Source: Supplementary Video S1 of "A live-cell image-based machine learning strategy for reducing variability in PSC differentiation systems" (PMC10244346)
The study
The authors film human pluripotent stem cells (PSCs) during chemically directed differentiation towards cardiomyocytes, and test whether label-free bright-field images carry usable information about cell state.

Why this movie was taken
It is a reference recording of one culture through the whole protocol. Unlabelled living cells are seen in bright field (grey). The protocol is CHIR99021 (Wnt activator) from day 0 for 24-48 h, IWR1 (Wnt inhibitor) for 48 h during days 4-6, and medium with insulin from about day 7. The last image is fluorescence after fixation: cTnT, a cardiomyocyte marker, in green; Hoechst, nuclei, in blue. One field is shown as a stitched mosaic of tiles, so straight grid lines are seams. Printed labels run from D-3 (three days before CHIR) to D12. Scale bar 500 µm. The cell line, CHIR dose and exact frame interval for this movie are not given; wells were generally imaged about 250 times.

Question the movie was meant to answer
How do the cells' shape, arrangement and position change during the protocol, and how does this relate to where cTnT is found at the end?

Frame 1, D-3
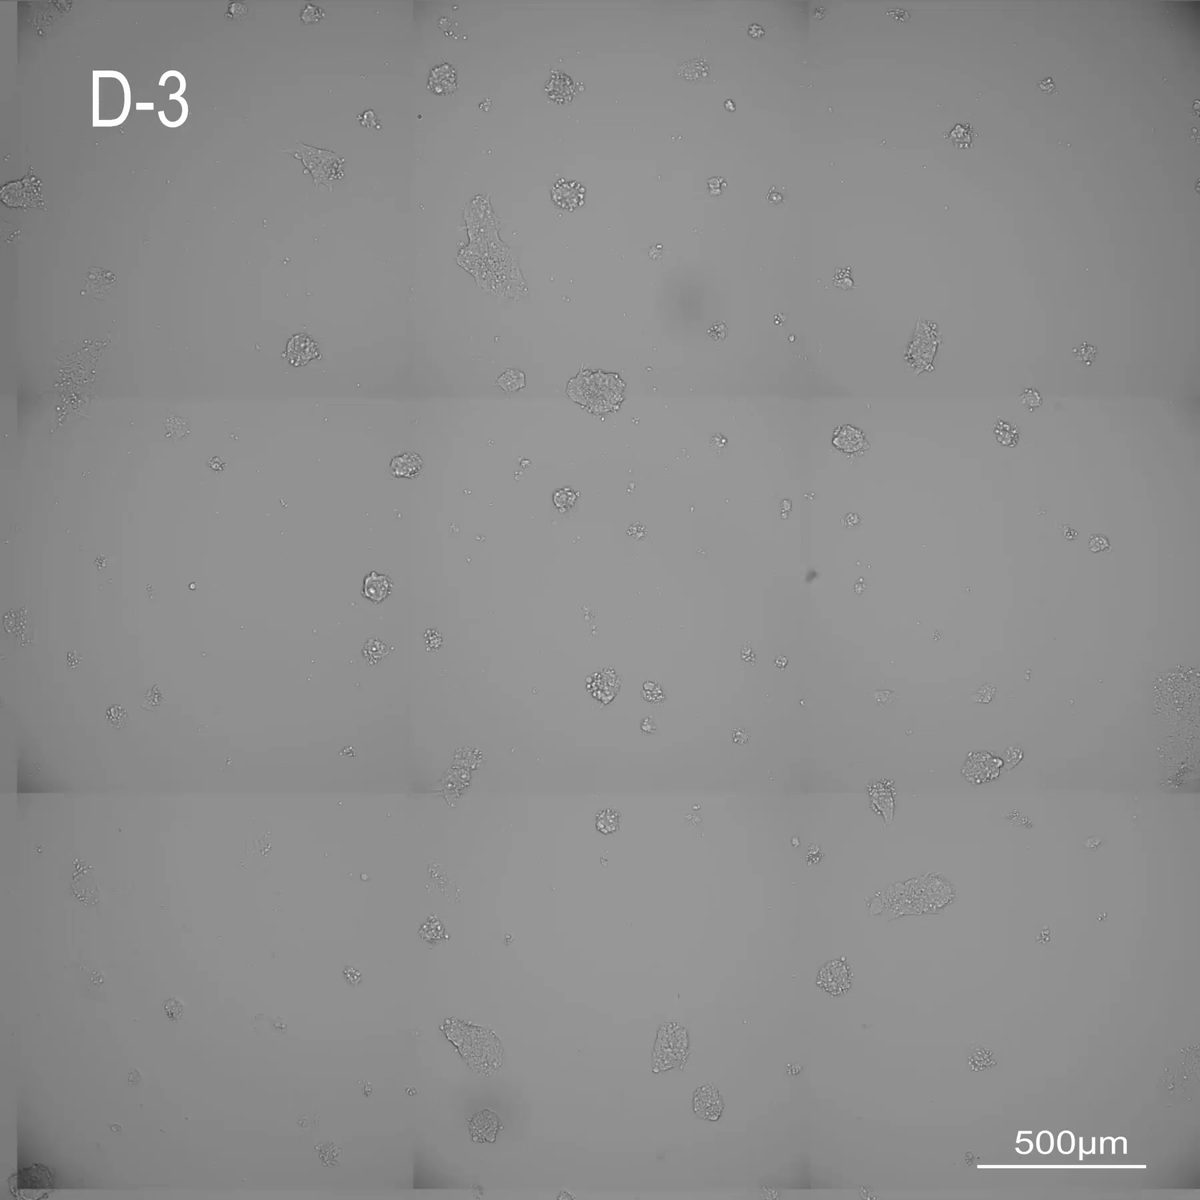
Human pluripotent stem cells survive best as epithelial colonies, held together by E-cadherin junctions and anchored through integrins to the coated dish. The protocol borrows the embryo's route to heart. CHIR99021 inhibits GSK3 and so stabilises β-catenin, which in other work drives these cells through a primitive streak-like state into mesoderm. IWR1 then stabilises Axin and lowers Wnt signalling, letting mesoderm become cardiac progenitors and finally cTnT-expressing cardiomyocytes. Because the response to CHIR depends partly on local density and colony geometry, the movie can ask whether where and how cells sit early relates to where cTnT appears at the end.

At D-3 no inducer has been added, and the cells appear to be freshly seeded as clumps and still settling. Dozens of separate islands, roughly 50 to 300 µm across, leave most of the substrate bare. Many are still compact, bumpy and refractile, so their cells are rounded and only partly spread. Others have flattened into thin, low-contrast sheets with irregular or tapered edges, showing firmer adhesion and spreading. The few isolated specks are probably single cells or debris. Bright field cannot confirm pluripotency, but this uneven seeding already sets up differences in local density that proliferation will probably amplify before CHIR.

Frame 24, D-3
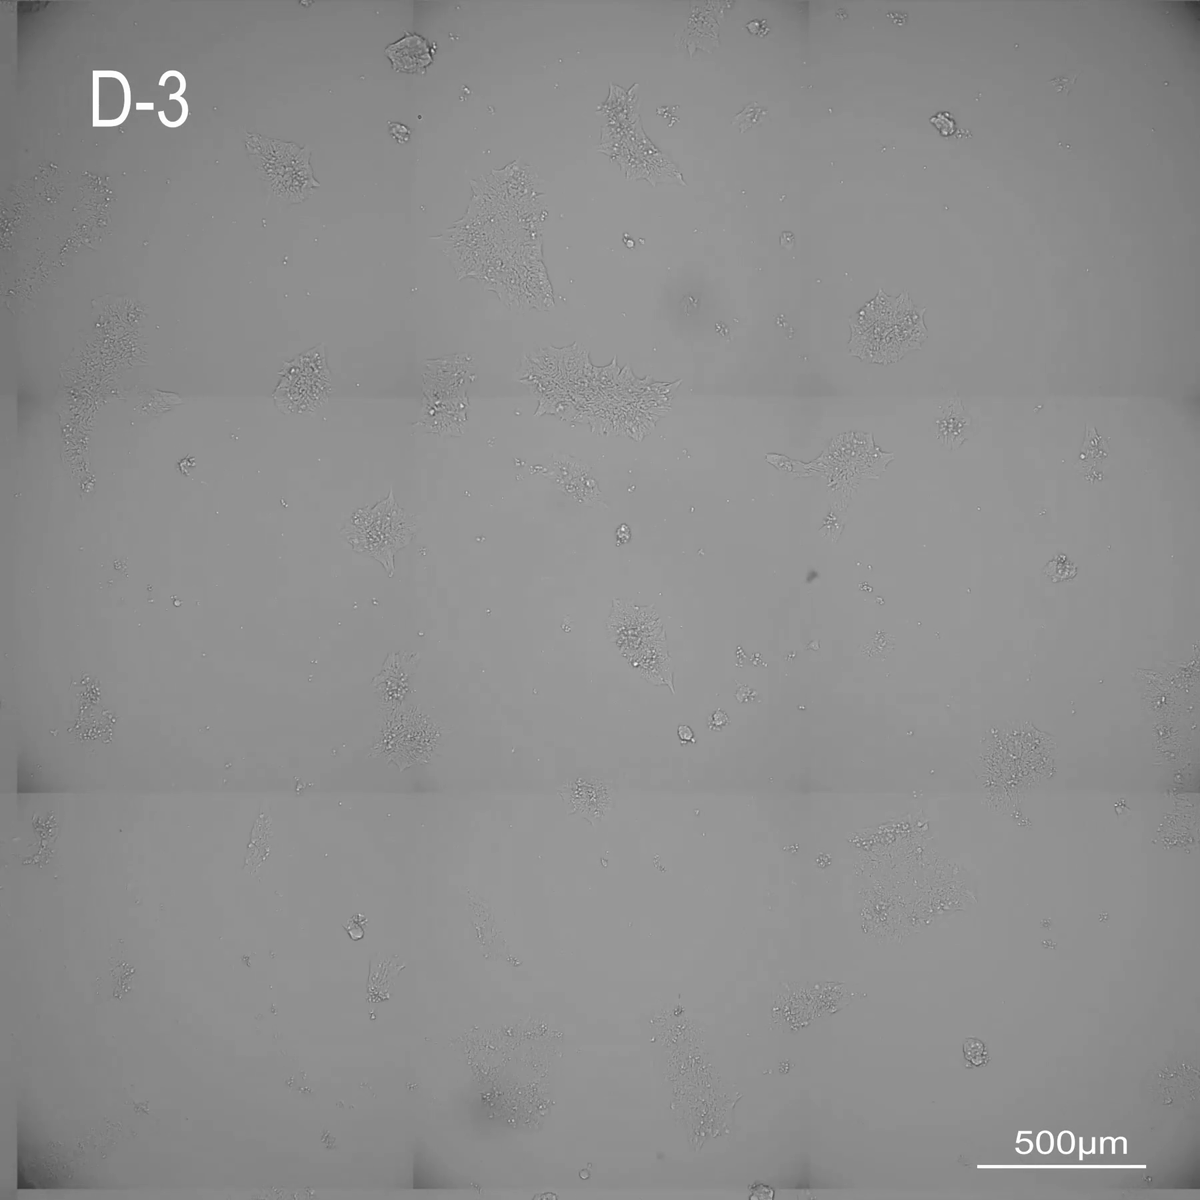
Most colonies are now attaching firmly and spreading. Clumps that were domed and refractile have flattened into thin sheets with spiky, concave-sided margins, as expected where edge cells grip the matrix and pull between adhesion points, probably through integrin anchorage, actin-driven protrusion and actomyosin tension. The large colony just above the centre widened from about 190 to 500 µm. Since the label still reads D-3, spreading probably explains more of this than division, although proliferation may contribute.

The response is uneven: several clumps stay rounded and compact, and some colonies first drew into smooth-edged, tight bodies before fanning out. Colonies also creep across the bare dish, and nearby clumps meet and coalesce, probably by forming cadherin junctions. Fewer, larger islands result. This qualifies the earlier emphasis on seeding: migration and fusion are already redrawing the local density pattern before CHIR. Loss of weakly attached clumps could also reduce their number.

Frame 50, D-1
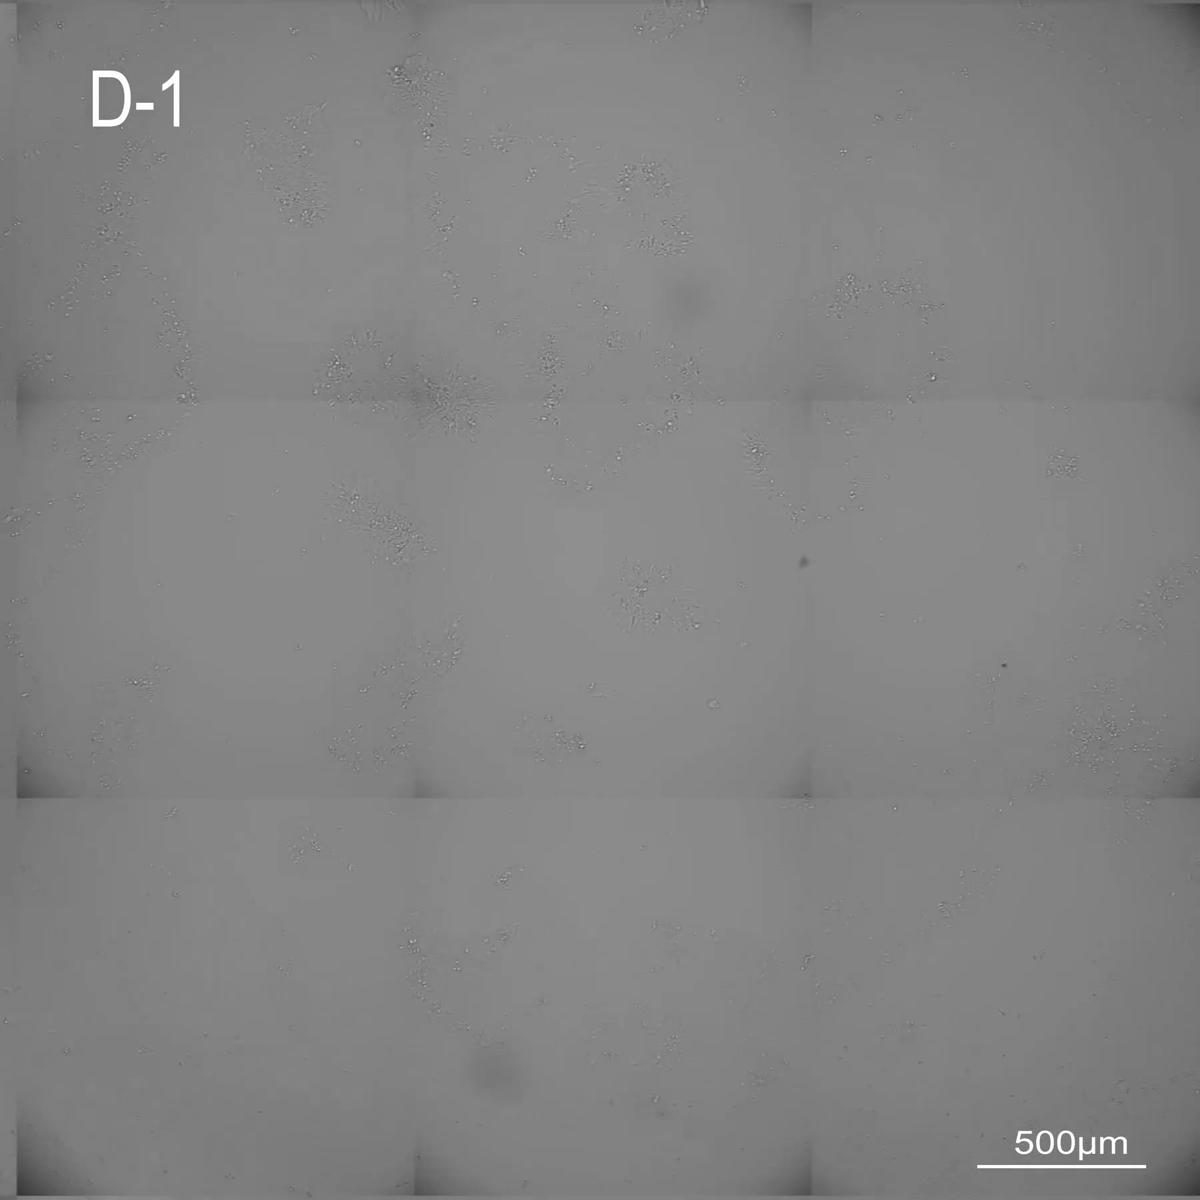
The colonies are remodelling from spiky islands into broader epithelial sheets, by fusion as well as spreading, with proliferation probably adding to both over these roughly two days. Early in D-2 the large colony above the centre joins its upper neighbour and later takes in a smaller one below, making one continuous sheet. Meanwhile a colony left of centre pulls into a thick, refractile, smooth-edged dome, holds that form, then flattens and radiates outward before D-1. A separate colony nearer the centre rounds up and relaxes earlier. Such compaction probably reflects cadherin-coupled actomyosin tension briefly exceeding substrate adhesion. If a ROCK inhibitor was used at seeding, its removal could contribute, but the staggered timing argues against a single medium change as the whole cause.

By D-1 most compact clumps are gone, having spread, merged or detached. Several colonies show arcs of bright, rounded cells around nearly featureless interiors, consistent with thin sheets; the rounded cells could be mitotic, loosely attached or dying. Low contrast or defocus hides many margins, so blank areas cannot be called cell-free. Density remains uneven a day before CHIR.

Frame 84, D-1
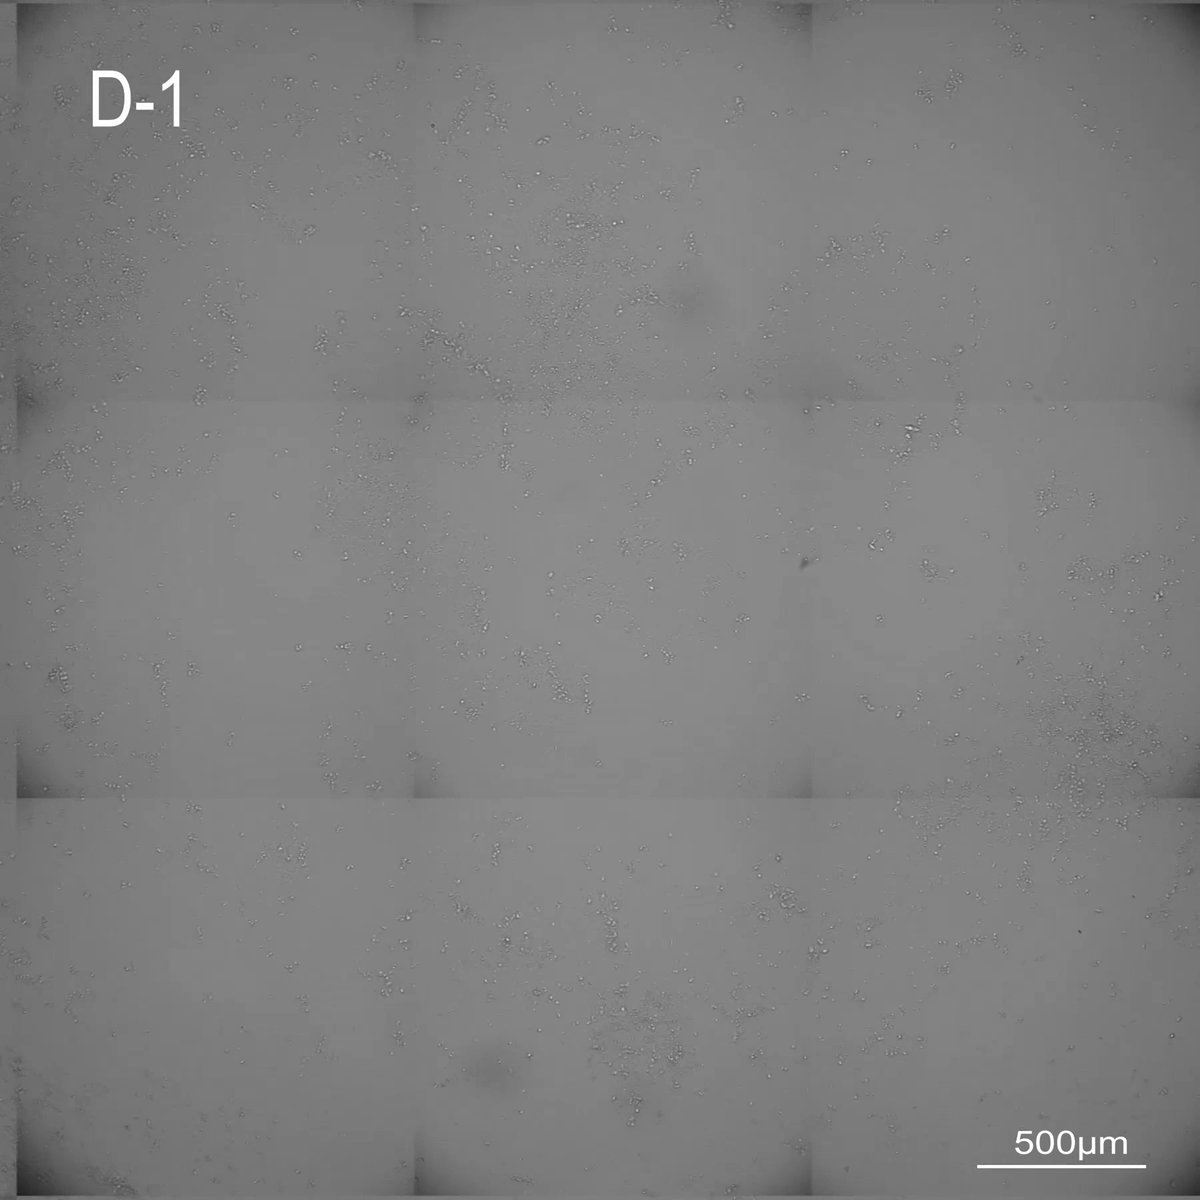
The colonies are merging into broader sheets whose margins can no longer be made out, mostly late in this interval. For roughly its first half they held recognisable outlines, and the elongated patch left of centre even stayed densely packed. Its border then blurred, and bright cells became scattered over a wider area. Outward spreading, with added cells from division, would produce this as neighbouring colonies meet. Very flat epithelium gives little bright-field contrast, however, so fading outlines need not mean that junctions are loosening.

Small, bright, rounded cells are now spread across much of the field. Some are probably mitotic, since dividing epithelial cells round up, but dying or loosely attached cells look similar and a medium change could redistribute them, so their number is not a measure of growth. Cells remain most crowded in the upper left, upper centre and lower right, and a new cluster of rounded cells appears at lower centre. Smooth areas persist between them; they could be bare dish or very flat cells. Local density therefore still appears uneven shortly before CHIR.

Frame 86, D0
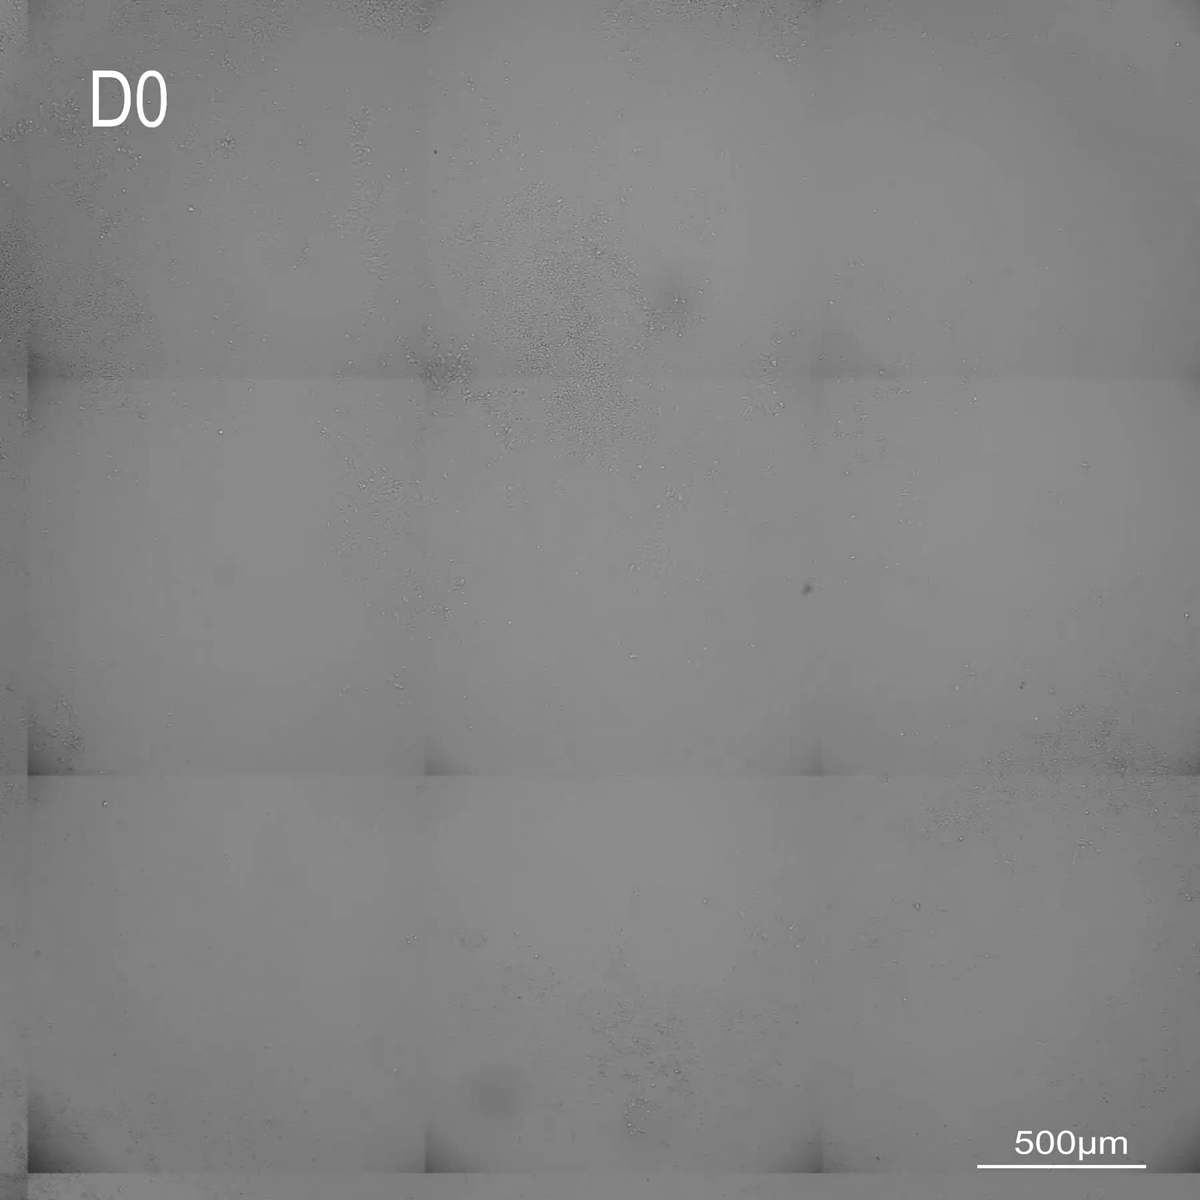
By D0 the culture has shed most of its small rounded cells, leaving attached sheets that still differ in density. The rounded cells barely changed through the end of D-1, then nearly all vanished in a single step at the D0 label, and the whole field shifted slightly, as if the plate had been handled. A medium change that washed away weakly held cells probably explains this better than simultaneous re-spreading, although a focus change or a recording gap could contribute. I earlier suggested that some were mitotic; this synchronous loss favours mainly dying or loosely attached cells, though mitotic cells also detach easily.

Finely granular, crowded patches persist at upper left, upper centre and lower right, with a sparser one at lower centre. They match the earlier crowded areas, so local density differences carry into the start of CHIR treatment. Smooth areas may hold flat cells or bare dish. No morphological response to Wnt activation is visible yet, and the frame does not show whether CHIR is already present.

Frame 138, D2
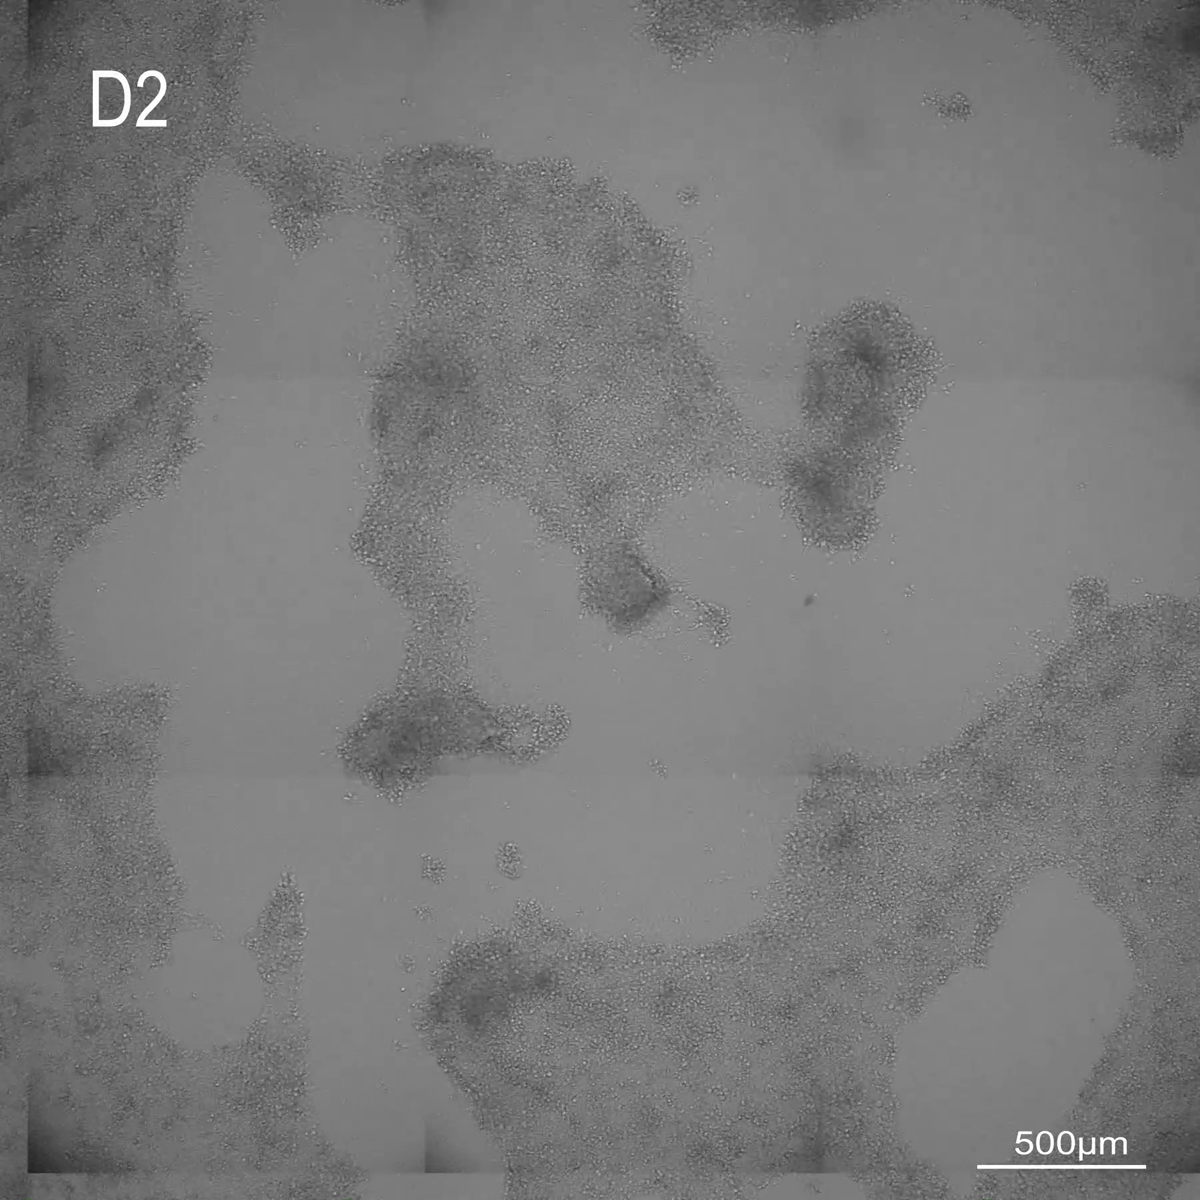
Under CHIR, the cells are changing from flat sheets into granular, contracting masses. Broad sheets already appear early on D1, too soon for growth alone, so much of the smooth area at D0 probably held flat cells; my "sparser" lower-centre patch was likely only the visible part of a larger sheet. Through D1 rounded, refractile cells spread across these sheets, while persistently blank gaps now look truly bare.

The margins then draw inward, so the sheets' share of the field falls from about 65% to 56%. The lobe right of centre narrows from roughly 600 to 400 µm, and its broad join to the central sheet thins to a slender bridge, leaving it nearly an island. From late D1 into early D2, thickening concentrates at free lobes, and the one below centre balls up, leaving a small cluster behind. Tension pulling weakly anchored ends into thicker tissue would explain this; broad sheets with more attachment hold their shape better.

In other work, CHIR promotes mesoderm induction with loss of E-cadherin [PMC13120680], which may loosen cells here. It can also kill cells, depending on their density and cell-cycle state [PMC5989659], and bright field cannot confirm fate.

